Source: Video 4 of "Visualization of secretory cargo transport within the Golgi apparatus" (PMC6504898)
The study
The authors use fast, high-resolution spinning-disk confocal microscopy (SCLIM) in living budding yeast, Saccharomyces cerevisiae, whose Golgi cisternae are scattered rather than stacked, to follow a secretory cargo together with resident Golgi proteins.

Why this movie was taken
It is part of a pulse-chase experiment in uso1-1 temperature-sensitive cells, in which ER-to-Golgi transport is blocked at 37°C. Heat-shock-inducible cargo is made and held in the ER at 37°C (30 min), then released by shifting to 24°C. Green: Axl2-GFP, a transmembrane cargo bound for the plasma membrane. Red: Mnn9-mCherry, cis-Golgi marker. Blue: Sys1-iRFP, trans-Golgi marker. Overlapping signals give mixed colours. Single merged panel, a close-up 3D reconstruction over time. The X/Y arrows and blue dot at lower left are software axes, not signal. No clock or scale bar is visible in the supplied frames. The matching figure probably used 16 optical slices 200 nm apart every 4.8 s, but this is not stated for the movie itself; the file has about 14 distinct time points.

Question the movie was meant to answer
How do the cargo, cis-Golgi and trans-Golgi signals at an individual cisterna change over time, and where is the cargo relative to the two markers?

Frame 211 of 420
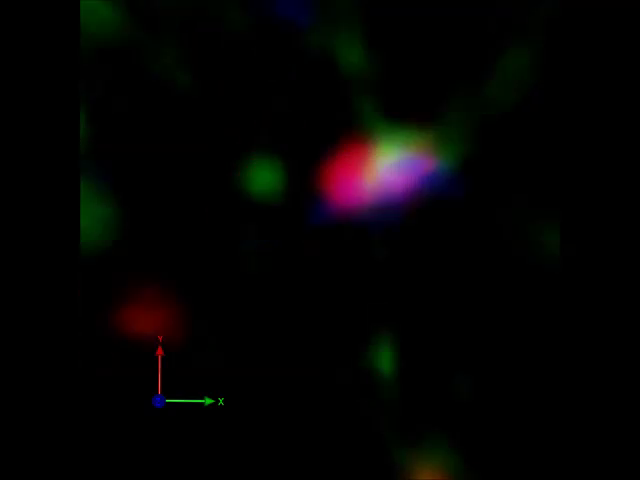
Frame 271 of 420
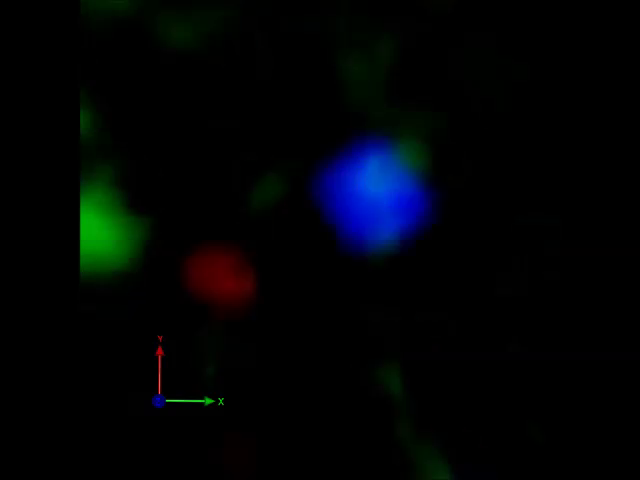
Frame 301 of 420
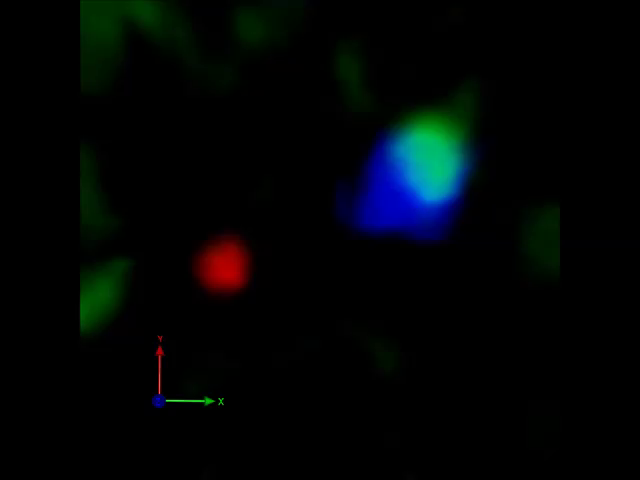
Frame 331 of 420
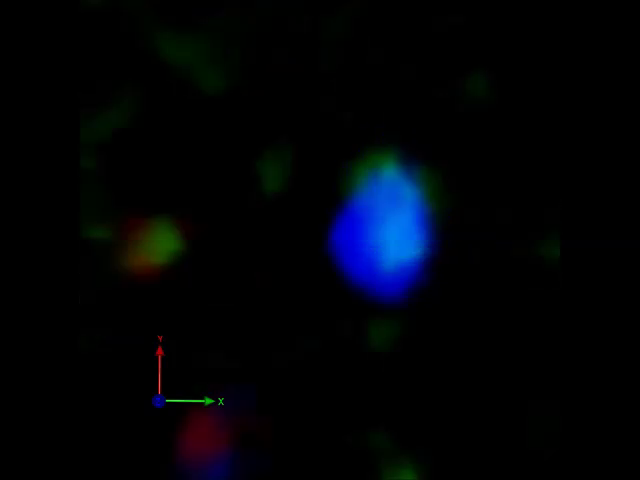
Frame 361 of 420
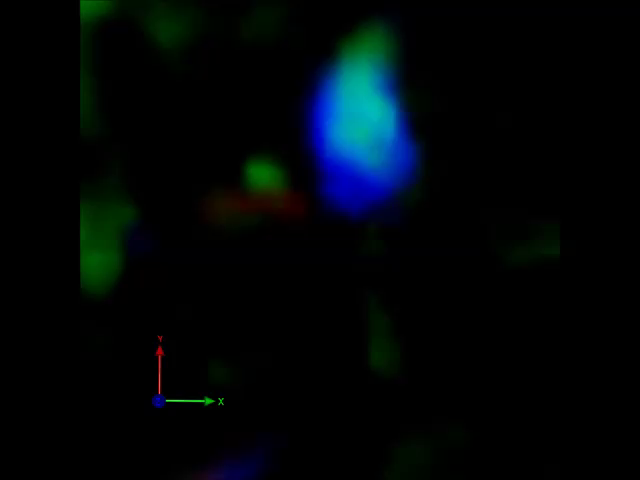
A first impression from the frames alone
The trans cisterna's cargo edge keeps facing the same side, where faint Axl2 strands meet it. Seen: at 211 faint Axl2 strands converge on the cargo flank. A dim Axl2 spot stays near that place at 246 and 271 while the Sys1 body shifts, and at 301 the cisterna's bright cargo zone lies there with a strand still attached in projection. At 331, 361 and 391 an Axl2 fringe or projection again faces that side, with a Sys1-only base opposite at 331 and 361. Free tumbling would be expected to point the cargo zone in varied directions, as in the cis phase. Inference: the late cisterna may be held in orientation, for example by contact with ER or by a track guiding an export domain. Alternatively, a second stationary ER element overlies it and supplies part of the cargo signal, including the sudden rise at 301. That second reading would weaken the claim that all the Axl2 there lies within the trans cisterna.

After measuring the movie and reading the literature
Late Golgi cargo side turns slowly, not anchored
In one of three yeast Golgi compartments that could be followed after turning from early to late, the cargo-rich side kept to roughly one side for about half a minute while turning slowly through about 85 degrees, and nothing measured shows that the endoplasmic reticulum held it there.

Three things limit this finding. The movie has no optical slices and no ER marker, so contact cannot be tested. No fixed anchor fits the data. And the persistent late cargo side is seen in one of three testable cisternae: yes in Video 4, no in the arrowhead cisterna of Video 5, no in Video 6.

What is seen is modest but real. The cisterna loses its cis marker, gains Sys1, and carries Axl2 off-centre. Over seven images from frame 211, the cargo offset points 43, 38, 45, 55, 68, 82 and 126 degrees, whatever threshold or reference is used. The first reader's 'same side' is too strong, because it drifts about 83 degrees in roughly 29 s, if the interval is 4.8 s. The cis-phase contrast is partly a measuring problem, since only four of seven cis offsets reach 10 pixels, though those four do vary.

Strands touch the cargo flank in two of seven images, 211 and 301. Surrounding faint Axl2 favours the cargo side on average more than chance, but not at 331.

Anchoring is not supported. The visible strands predict the cargo direction with errors of 43 to 53 degrees, worse than the 29 degrees of a constant direction. The body travels 54 to 101 pixels in its last steps and changes its long axis. Unanchored turning with the observed 20-degree steps gives such clustering in 84% of simulations, so the clustering needs no anchor. It leaves open why the steps are small: with 90-degree steps it would occur in 1.5%. Nor is slow turning special to trans cisternae, since in Video 6 cargo keeps a side relative to the early marker Sed5 (R = 0.91).

An overlying ER element cannot be the bulk cargo after 301, which overlaps Sys1 and moves with it, but may add to the side signal at 211 to 271. A constant channel offset could contribute.

The paper shows this cisterna in Figs. 4B and 5A, and siblings in Figs. S2 and S3, and describes a restricted cargo zone but not its orientation in the passages read. It is the nearest known work; others cover cis-side ER contact, late zones and ER to medial-Golgi tethers. What is left as new is a measured slow drift in one projected cisterna, cause untested. My reading: a known asymmetric cargo zone on a slowly turning cisterna.

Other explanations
1) Orientation held by ER contact (about 6%). For: strands touch in 2 of 7 late images; ranks 0 and 3 of 24 at 241 and 301. Against: ranks 9, 14, 9 at 211, 331, 361; anchor fits worse than a constant direction; large translations; 1 of 3 testable cisternae. An ER element moving with the cisterna is not excluded by the fixed-anchor test. Needed: ER marker, slices, tricalbin loss; cannot be run here.

2) Overlying ER element or small carrier adds to the green signal (about 15% as main cause; likely a contributor at 211-271). For: separate peaks or shoulder at the edge. Against: at 301-391 the main cargo overlaps Sys1 and travels with it over 54-101 px. Needed: slices; cannot be run here.

3) Fixed green-to-infrared misregistration (about 8%). For: offsets of 15-35 px are roughly 45-100 nm by my rough comparison with the Fig. 4B scale bar; no alignment check in the Methods passage read; mean late offset is (+10, +19) px with SD only (9, 7) px, so a constant part is possible. Against: direction drifts 83 deg, length varies twofold, Videos 5 and 6 point elsewhere. Needed: bead image; not available.

4) Motor or actin track pulling an export domain (about 6%). Myo2 reaches the yeast TGN before vesicle budding. For: at the 331-to-361 step motion is 104 deg with cargo at 82 deg. Against: the step before moves at -117 deg with cargo at 68 deg. No bud, actin or Myo2 label here.

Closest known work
Nearest: PMC6504898 (source, opened). Same cisterna, same asymmetric cargo zone, cis-Golgi contact with ER. Left as new: only the measured slow drift of the cargo side in one cisterna.
PMC10950332 (opened by keyword): yeast ERGIC and cis-Golgi approach ER exit sites; early, not trans, contact; no orientation in the passages read.
PMC6703704 (opened by keyword): segregated zones in late Golgi/TGN cisternae, including Sys1 versus clathrin; no orientation in the passages read.
PMC10583516 (opened by keyword): review of Nvj2 and tricalbins at ER to medial-Golgi contacts; a possible tether only.
PMC9671497 (opened by keyword): Myo2 arrives at the TGN before budding; a possible track only.
PMC9096111 (opened by keyword): review of Golgi/TGN zones.
PMC7997971 (abstract only): sorting zones in plant TGN.

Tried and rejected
Uniform-direction test as proof of anchoring (naive p = 0.0008): rejected, because a slow unanchored walk gives the same R. Fixed lab anchors, including the visible strands: worse than a constant direction. Green mask alone: merges a neighbour at 151, so inside-only offsets were added. Sys1-only reference: late clustering stays. Splices: none beyond the 30-frame holds. Straight lower edge of the green halo at 391: fades over about 35 px, not a hard paste edge; compression blocks in dim areas limit the faintest strands. Pooled Video 5 objects: replaced by a separate reading of the two followed cisternae, tilted-view frames not counted.

